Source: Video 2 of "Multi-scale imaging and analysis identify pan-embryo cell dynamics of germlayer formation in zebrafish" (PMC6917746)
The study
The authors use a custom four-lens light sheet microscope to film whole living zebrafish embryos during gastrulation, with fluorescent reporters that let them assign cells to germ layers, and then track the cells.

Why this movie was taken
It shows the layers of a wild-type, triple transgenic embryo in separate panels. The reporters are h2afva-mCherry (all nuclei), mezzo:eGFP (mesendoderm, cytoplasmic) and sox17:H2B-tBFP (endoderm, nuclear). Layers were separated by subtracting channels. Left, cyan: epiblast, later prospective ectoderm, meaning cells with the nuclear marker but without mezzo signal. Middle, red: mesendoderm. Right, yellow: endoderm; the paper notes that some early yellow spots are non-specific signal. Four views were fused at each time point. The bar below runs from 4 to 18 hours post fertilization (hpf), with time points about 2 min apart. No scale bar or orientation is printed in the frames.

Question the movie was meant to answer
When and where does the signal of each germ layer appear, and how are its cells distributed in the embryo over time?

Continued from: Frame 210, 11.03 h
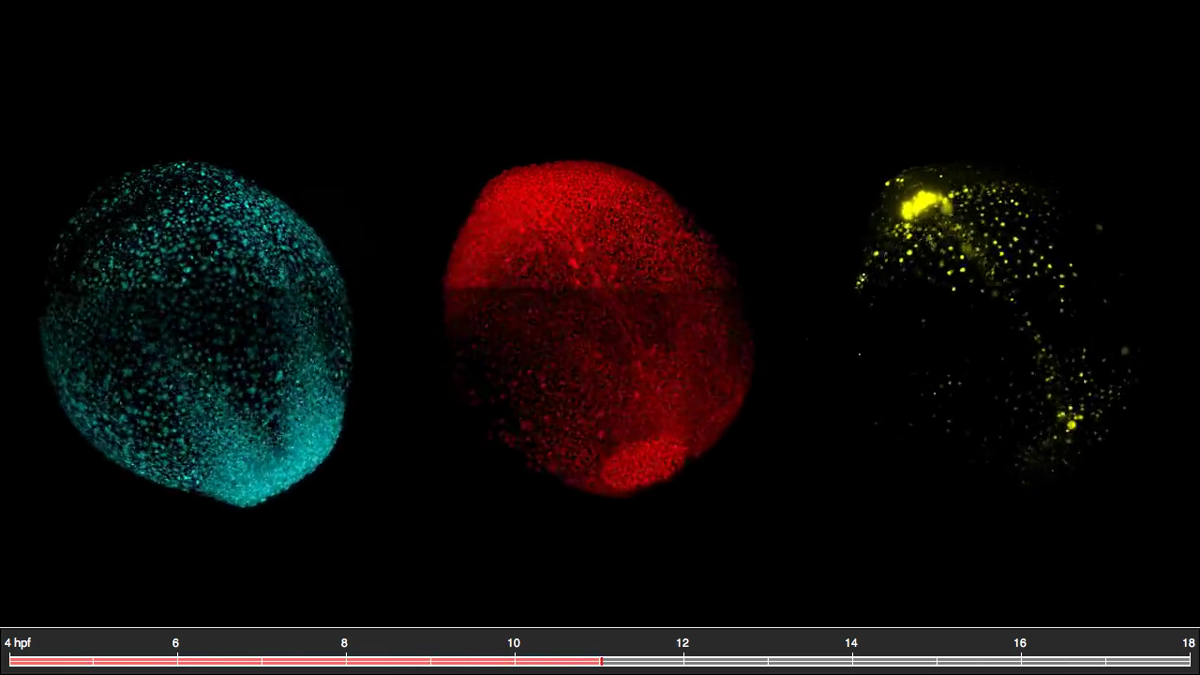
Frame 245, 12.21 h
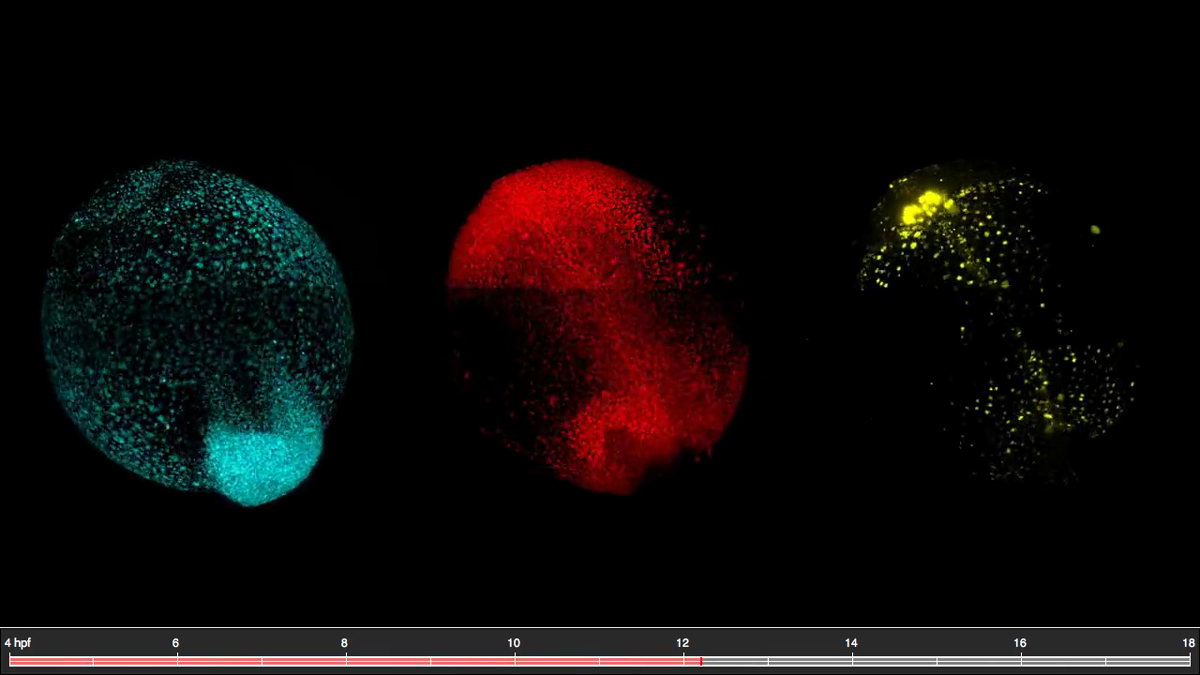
Dorsal convergence now draws mesendoderm off both flanks onto the axis, while the head rudiment compacts. One flank empties almost completely of mezzo-positive cells from about 11.4 h, and on the other a continuous sheet breaks into separate cells. What remains is a band joining tailbud to head, fitting axial plus paraxial mesoderm; no somite boundaries are resolvable.

The epiblast's crowded arms shorten and merge into a dense block at the head end, probably the condensing forebrain and eye primordia. From about 11.4 h the mezzo-positive oval is indented there and becomes a horseshoe around this block. The two share the same straight edges, with strong epiblast-class signal exactly where mezzo is weak. Tissue rarely meets along such lines, so a fusion seam and channel subtraction probably shape both, although brain growing over a spreading polster, or fading mezzo, could contribute.

Anterior endoderm spreads into a wider, looser patch, probably pharyngeal endoderm, linked tailward by a sparse row. The tail cluster becomes lobed but stays together, and no vesicle lumen is clear.

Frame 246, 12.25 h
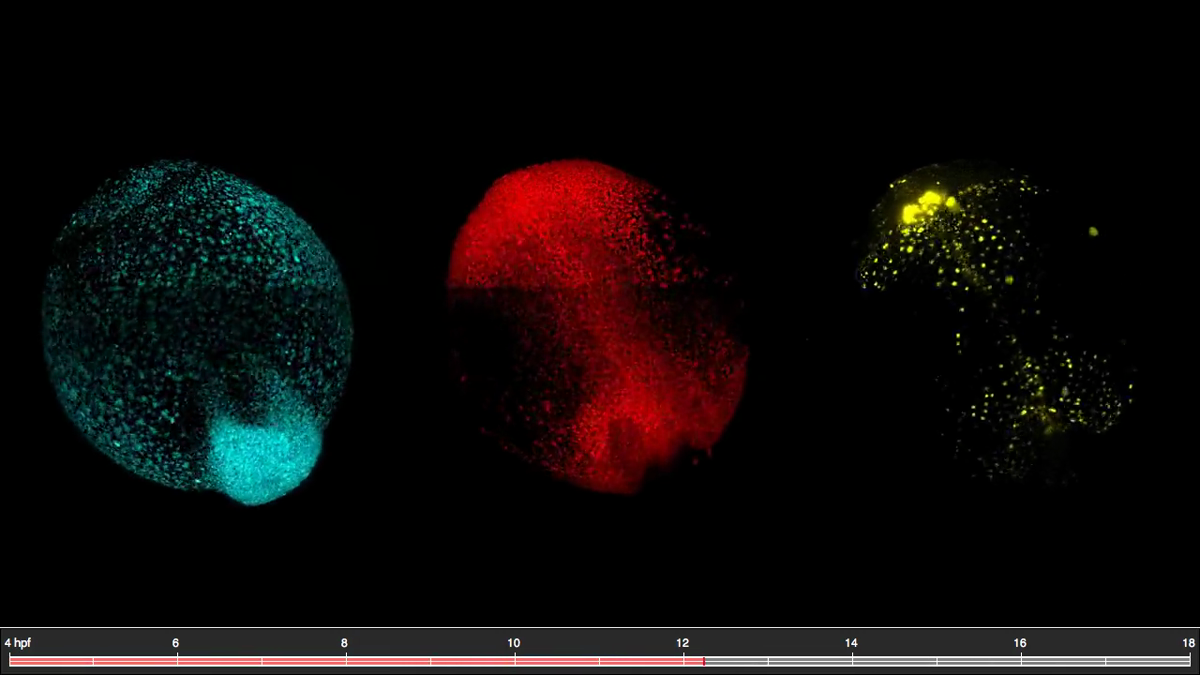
The embryo rolls suddenly in this two-minute interval, while its germ layers keep their arrangement relative to one another. Mezzo-negative surface nuclei and the mezzo-positive axial band jump in opposite directions, each by about 5% of the embryo's radius, after many time points with almost no displacement. Near and far sides moving oppositely is what rotation produces; convergence would not act this abruptly. The cause is not visible; a mechanical shift in the mount is as likely as an active twitch.

The mezzo-positive band still joins tailbud to head, the dense epiblast block, probably forebrain and eye primordia, persists, and the tail sox17 cluster stays lobed with no clear vesicle lumen. Changes in the apparent outline of the head block or the spread of flank cells here are therefore better read as a new viewing angle than as morphogenesis. The gap inside the mezzo-positive horseshoe also persists, so it is not momentary flicker, but this does not separate a real boundary from a fusion or subtraction edge.

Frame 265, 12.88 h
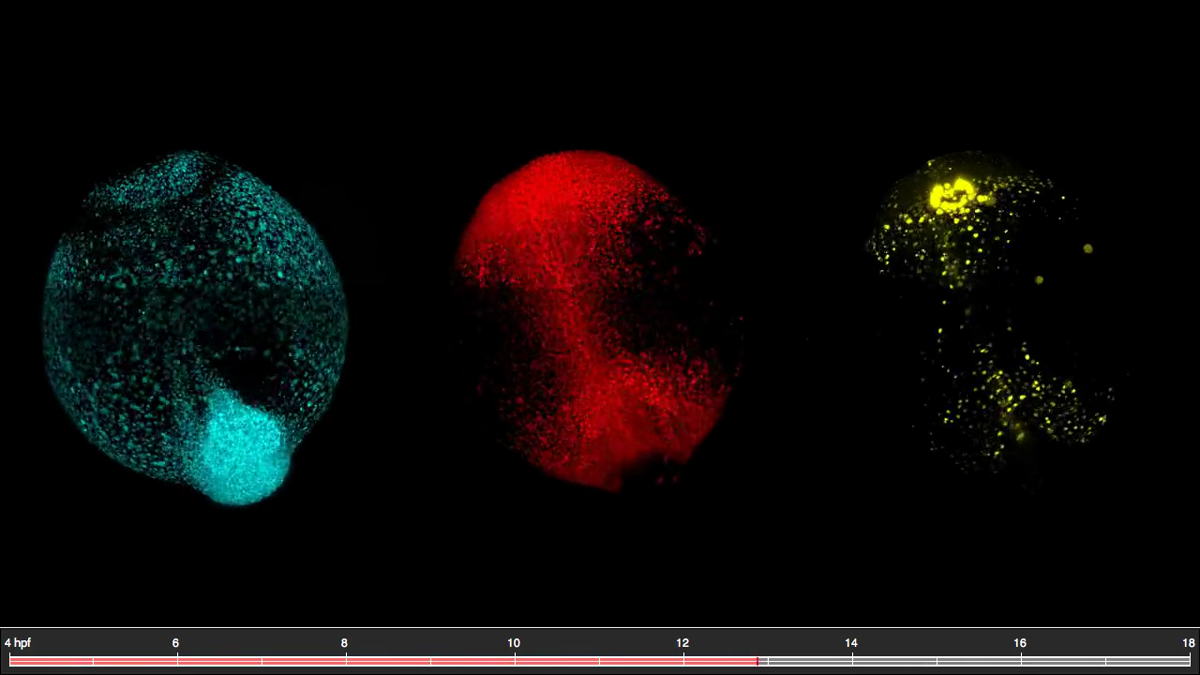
Kupffer's vesicle is probably now opening its lumen. The compact sox17-positive tail cluster becomes curved around a dark centre by 12.45 h, and by 12.68 h its nuclei form a ring that persists. In zebrafish, forerunner cells polarize into an epithelium around a fluid-filled space, later growing the cilia that set left-right asymmetry. The ring strongly supports the forerunner identity, although only nuclei are labelled.

The head ectoderm keeps condensing. The apparent retraction of its flank-side extension by about 12.45 h coincides with continued rolling of the embryo, so part of it is viewing angle. The block then narrows more slowly, bulging from the yolk with a point toward the tail, which fits neural keel cells converging on the midline. At the tailbud, small mezzo-negative nuclei gather into a well-bounded oval patch, probably tailbud ectoderm or progenitors without strong mezzo.

Mezzo-positive cells thin on one flank while the axial band becomes narrower and straighter, and by 12.88 h faint rounded outlines beside it are possibly the first resolvable somites. Posterior endoderm aligns along the band. The indentation in the mezzo-positive horseshoe partly fills while the brain block remains, weakening the brain-overgrowth explanation.

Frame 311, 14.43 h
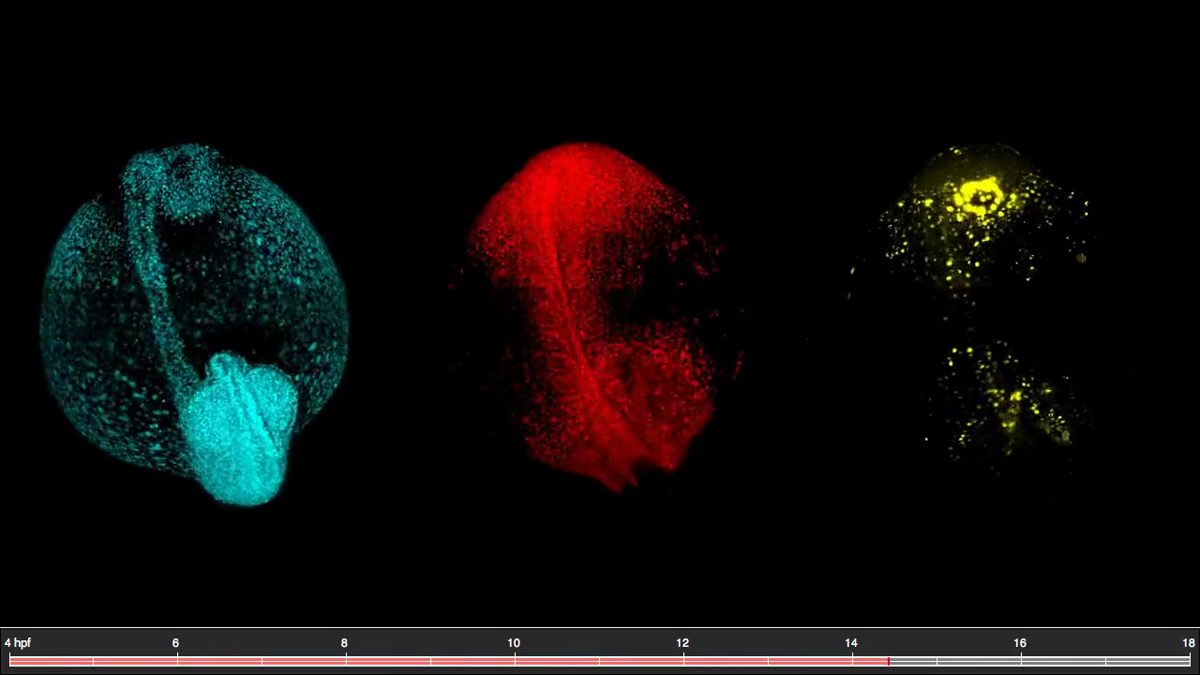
The neural tissue is condensing into a rod along the whole axis while somites become visible beside the notochord. From about 13.2 h, rounded blocks with bright outlines line both sides of the axial mezzo band, and they persist to 14.43 h; repeated units in this place are almost certainly somites. The fine line sharpening between them is probably notochord. A faint strand of mezzo-negative nuclei appears over it by about 13.2 h, then becomes narrower, denser and sharply bounded. Convergence of neural keel cells explains the narrowing; fading mezzo, which no longer subtracts them, may help explain why they appear. At the tail, the mezzo-negative patch rounds up and joins the rod.

The head block develops a rounded side lobe and long grooves from about 13.4 h, becoming clear by 13.93 h. This fits an optic vesicle separating from the forebrain, so brain and eye regions are now distinguishable. Mezzo signal thins over that lobe.

Kupffer's vesicle probably inflates, since its sox17-positive ring opens wider around a dark centre. Anterior endoderm loses its outlying wing and gathers near the midline, as sustained narrowing of the endoderm at these stages predicts (PMC5450312), although reporter fading could also thin it.

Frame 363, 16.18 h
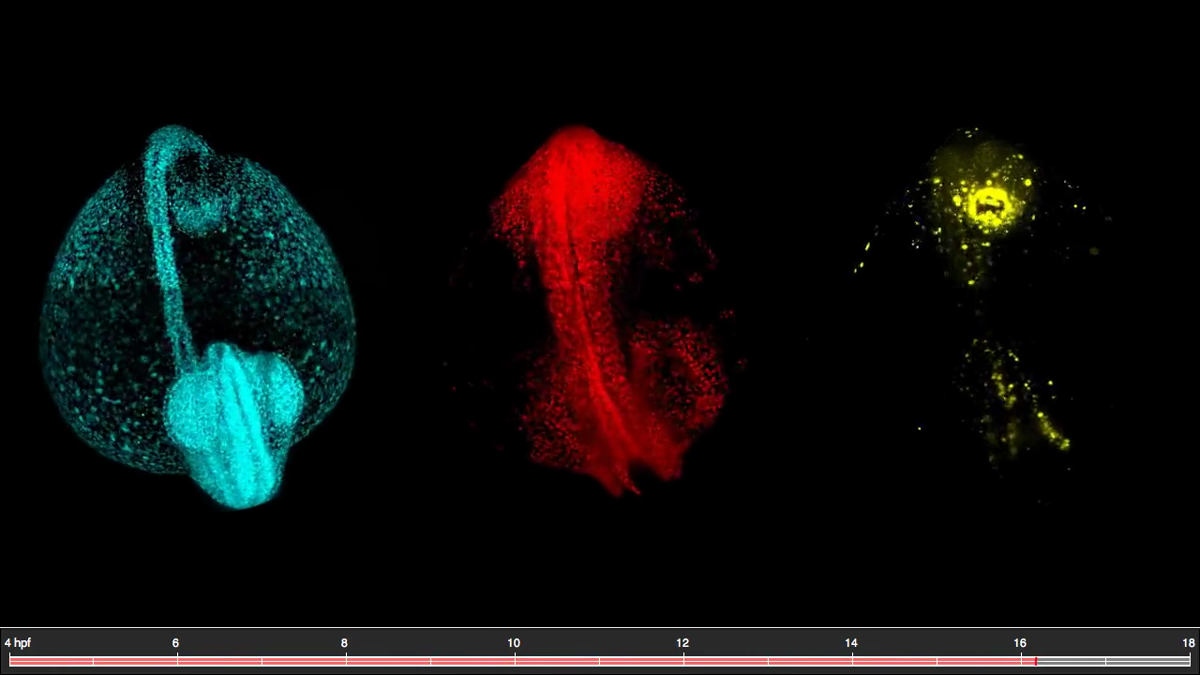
The head rudiment now resolves into a brain flanked by paired optic vesicles. A second rounded lobe bulges clearly on the opposite side by about 15.0–15.3 h, and both lobes stand apart from a brighter, grooved midline ridge. Scattered mezzo-positive cells surround a weakly labelled area over one lobe, probably head mesenchyme or spreading hatching gland.

The neural rod narrows further and, from about 15.3 h, shows two parallel rows of nuclei, consistent with left and right halves meeting at a midline. It also arches farther off the yolk as the tail region protrudes, fitting posterior extension. Mesendoderm clears from the tail-side flanks into a sharper axial and paraxial band, in which somite-like blocks remain visible on both sides of the notochord line.

The sox17-positive ring stays open around an irregular dark centre, so Kupffer's vesicle persists, but its earlier apparent inflation does not visibly continue; the ring brightens and thickens instead. Scattered endoderm thins, and anterior endoderm resolves into two streaks, probably bilateral pharyngeal endoderm, although fading sox17 signal may contribute.

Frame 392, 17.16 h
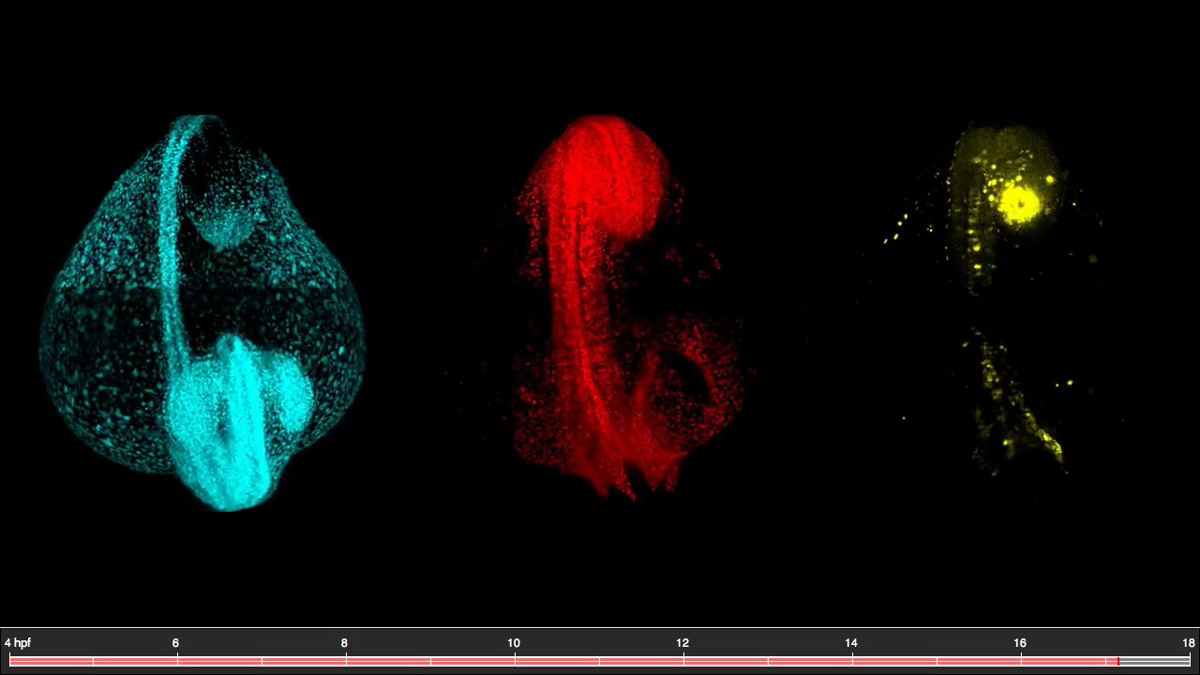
The embryo is lengthening its trunk and shaping its tail. The mezzo-positive tail mesendoderm compacts into a smooth, rounded lobe that curls farther over the yolk by 17.16 h, while cells on the nearby flanks thin out. The outline tapers progressively toward the tail, probably as the growing axis and yolk change shape together. The axial and paraxial band straightens, and its regularly spaced blocks, probably somites, remain visible but look finer and closer together as the band narrows. A ladder-like pattern in the sox17 channel at the same level may be endoderm beside them or bleed-through.

The dark centre of Kupffer's vesicle shrinks steadily from about 16.5 h, leaving a compact sox17-positive cluster with only a small central gap. Vesicle collapse is likely: in other embryos, sox17-positive vesicle cells converge into the lumen at around the 14-somite stage (PMC12211557). The curling tail could still turn part of the ring away from view.

In the head, mezzo-positive cells outline an increasingly clear oval over one optic lobe, suggesting mesenchyme arranging around the eye. Anterior endoderm keeps its two streaks, one sharpening, consistent with pharyngeal organization.

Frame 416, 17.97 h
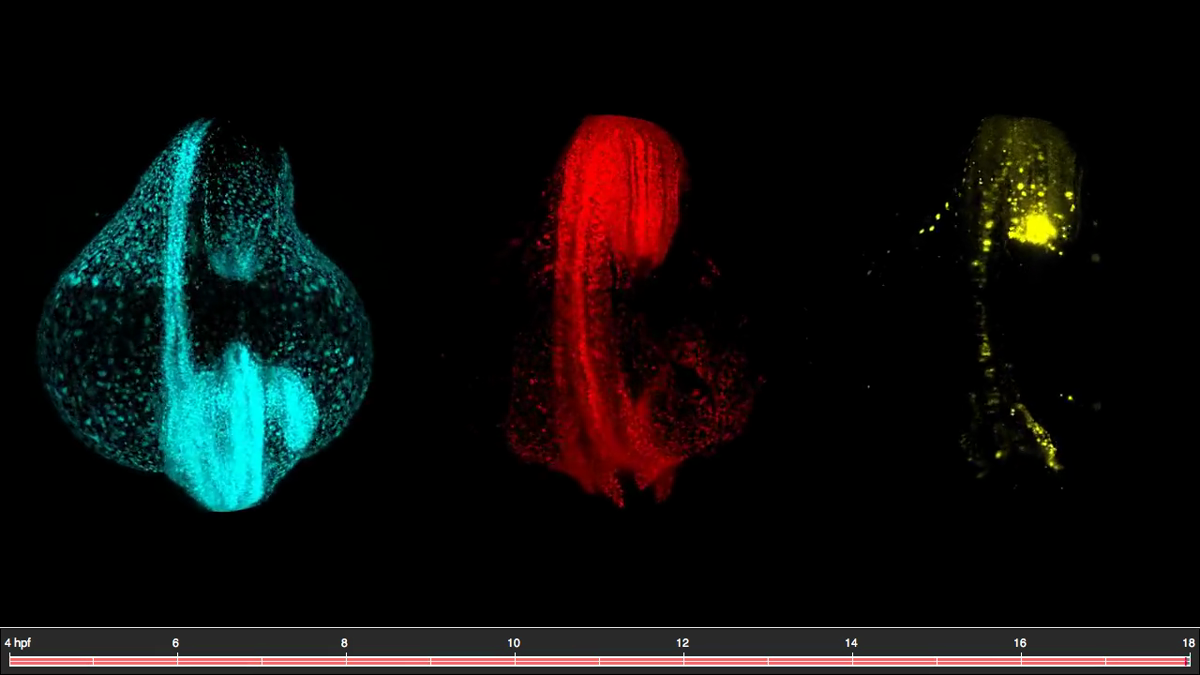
The embryo is extending its tail while the yolk beneath probably begins to form the yolk extension. The pear-shaped outline becomes concave on both sides near the tail, clearest from about 17.7 h, giving the earlier taper a narrow neck. In zebrafish, the posterior yolk constricts at about this stage. The mezzo-positive tail lobe lengthens steadily and curls farther over the yolk; its straight stripes also appear faintly in the other panels, so they may be light-sheet shadows.

The sox17-positive cluster travels with the lobe's tip, loses its central gap by about 17.3 h, then becomes irregular and flatter, with scattered spots nearby. This fits Kupffer's vesicle collapsing; in other embryos its cells then leave the cluster and migrate toward the tail tip (PMC12211557). Tail curling could still hide a remnant lumen.

Trunk endoderm now forms a thin, nearly continuous row between tail and head, consistent with midline gut precursors, although detection across the seam may have improved. Somite-like blocks persist. Mezzo signal fades around the eye, blurring its oval border, so reporter loss is more likely than cell departure alone.

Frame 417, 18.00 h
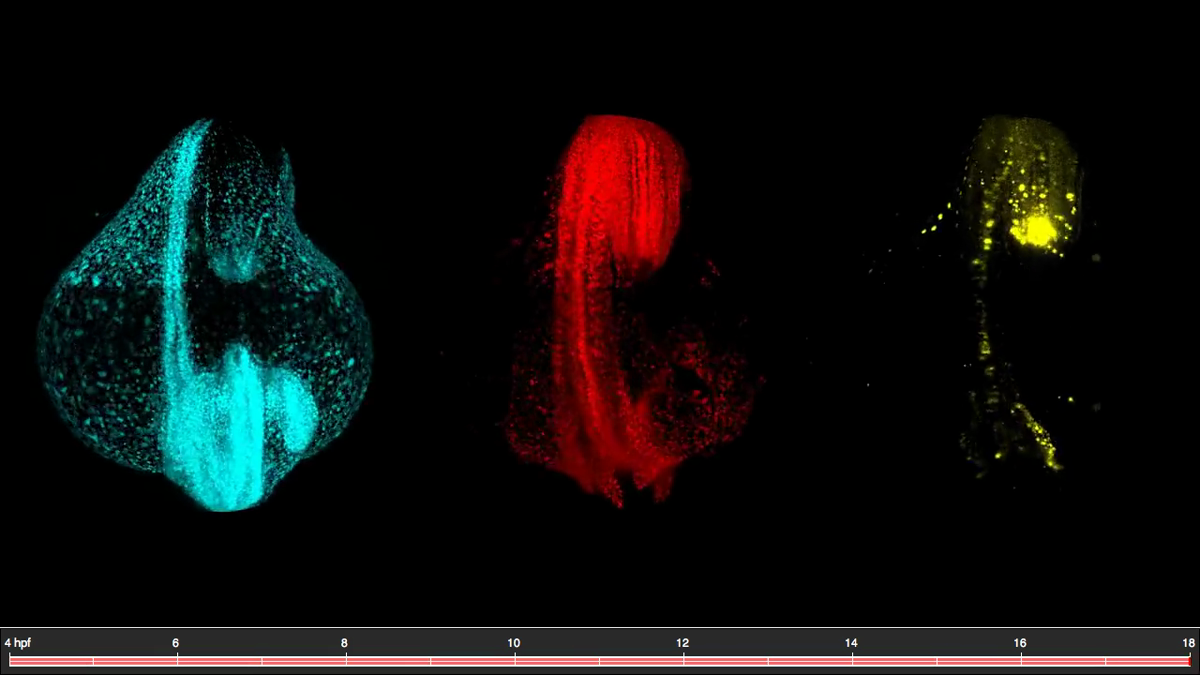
The germ layers keep their arrangement over these last two minutes, so tail extension and yolk narrowing are slow, cumulative processes rather than sudden shifts. The neural rod still joins the trunk to a brain with paired optic lobes, the mezzo-positive axial and paraxial band still runs into the curled tail lobe, and the sox17-positive cluster stays compact at the lobe's tip with no clear lumen. A short line of mezzo-negative nuclei beside the tail tip looks slightly sharper, but the change is too small to read as cell movement.

The final layout shows what convergence has achieved. Mesendoderm that began as a marginal ring is now mostly gathered along the axis and tail, with scattered cells around the head. The remaining endoderm signal forms a thin trunk row and pharyngeal streaks. Ectoderm has separated into dense neural tissue and sparse nuclei over the yolk, probably epidermis and enveloping layer. Fading reporters mean that weak signal, especially in the head, does not prove that cells are absent.

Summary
Nodal signalling at the blastoderm margin is known to induce mesendoderm, and its strongest activity favours endoderm; cell movements then build layers and an axis. At 4.00 h all visible nuclei were mezzo-negative. Mezzo appeared in one marginal sector at about 4.1 h and encircled the margin by about 5.14 h, while the whole embryo rolled animal pole forward. From about 5.9 to 9.35 h, mesendoderm spread toward the animal pole, probably beneath epiblast moving the opposite way, while the margin advanced over the yolk and nearly closed by 8.75 h. Convergence then emptied the flanks: by 11.03 h a mezzo-positive axial streak and a dense anterior oval were visible, and from about 13.2 h somites lined the axial band. By 14.43 h a narrow neural rod lay over it. Ectoderm formed a brain with paired optic lobes by about 15.3 h. The sox17-positive tail cluster, probably forerunner cells, formed a ring at 12.45–12.68 h, probably Kupffer's vesicle, which lost its visible opening by about 17.3 h. By 18.00 h the tail had extended and curled over a narrowing yolk.

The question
The movie answers this partly. Mesendoderm is clearest: marginal signal from about 4.1 h, a ring by 5.14 h, broad animal-ward spread at 6.83 h, and an axial band with somites by 14.43 h. Epiblast covers the cap at 4.00 h, then resolves into dense neural tissue and sparse surface nuclei (14.43–18.00 h), though subtraction initially includes uninduced mesendoderm, empties the class over strong axial mezzo at 8.75 h, and may later include cells whose mezzo has faded. Endoderm onset is uncertain: early spots at 4.00 h are non-specific, detection changes abruptly at about 5.72 h, marginal signal at 6.83 h is plausible, and scattered cells are convincing by 8.75 h. They occupy tail-side and anterior regions at 11.03 h, then a thin row and streaks at 18.00 h. The fusion seam and whole-embryo rolls (4.0–5.9 h, 7.7–8.75 h and abruptly at 12.25 h) limit regional comparisons.

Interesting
First, mezzo began in one sector, followed by a separate, nearly opposite arc at about 4.84 h; the study's motion-corrected cell tracks also show separate mezzo-positive cells on the far margin. Marginal cells may reach the Nodal response threshold locally, with a dorsal lead, rather than relaying induction from one origin; maternal Eomesa can activate ndr1 around the whole margin (PMC9178097). Confidence is moderate, because views may differ in sensitivity. Imaging rotated embryos with pSmad2 staining and a dorsal marker would test it.

Second, the sox17-positive tail cluster opened into a ring, then lost its gap while the tail curled. Kupffer's vesicle formation is likely, and so is its collapse, since its cells are known to converge into the lumen at around the 14-somite stage (PMC12211557), although tilt could hide a remnant lumen. A membrane or apical marker, viewed in three-dimensional sections, would measure lumen volume.

Third, between 5.9 and 6.83 h mezzo-positive front cells moved toward the animal pole while epiblast nuclei over the same sector moved toward the margin. Whole-embryo rotation cannot move both ways on the near side, so this is good evidence for two layers sliding past each other. Depth is not visible in the projection; sections with a membrane marker would show whether the layers touch and drag on one another.

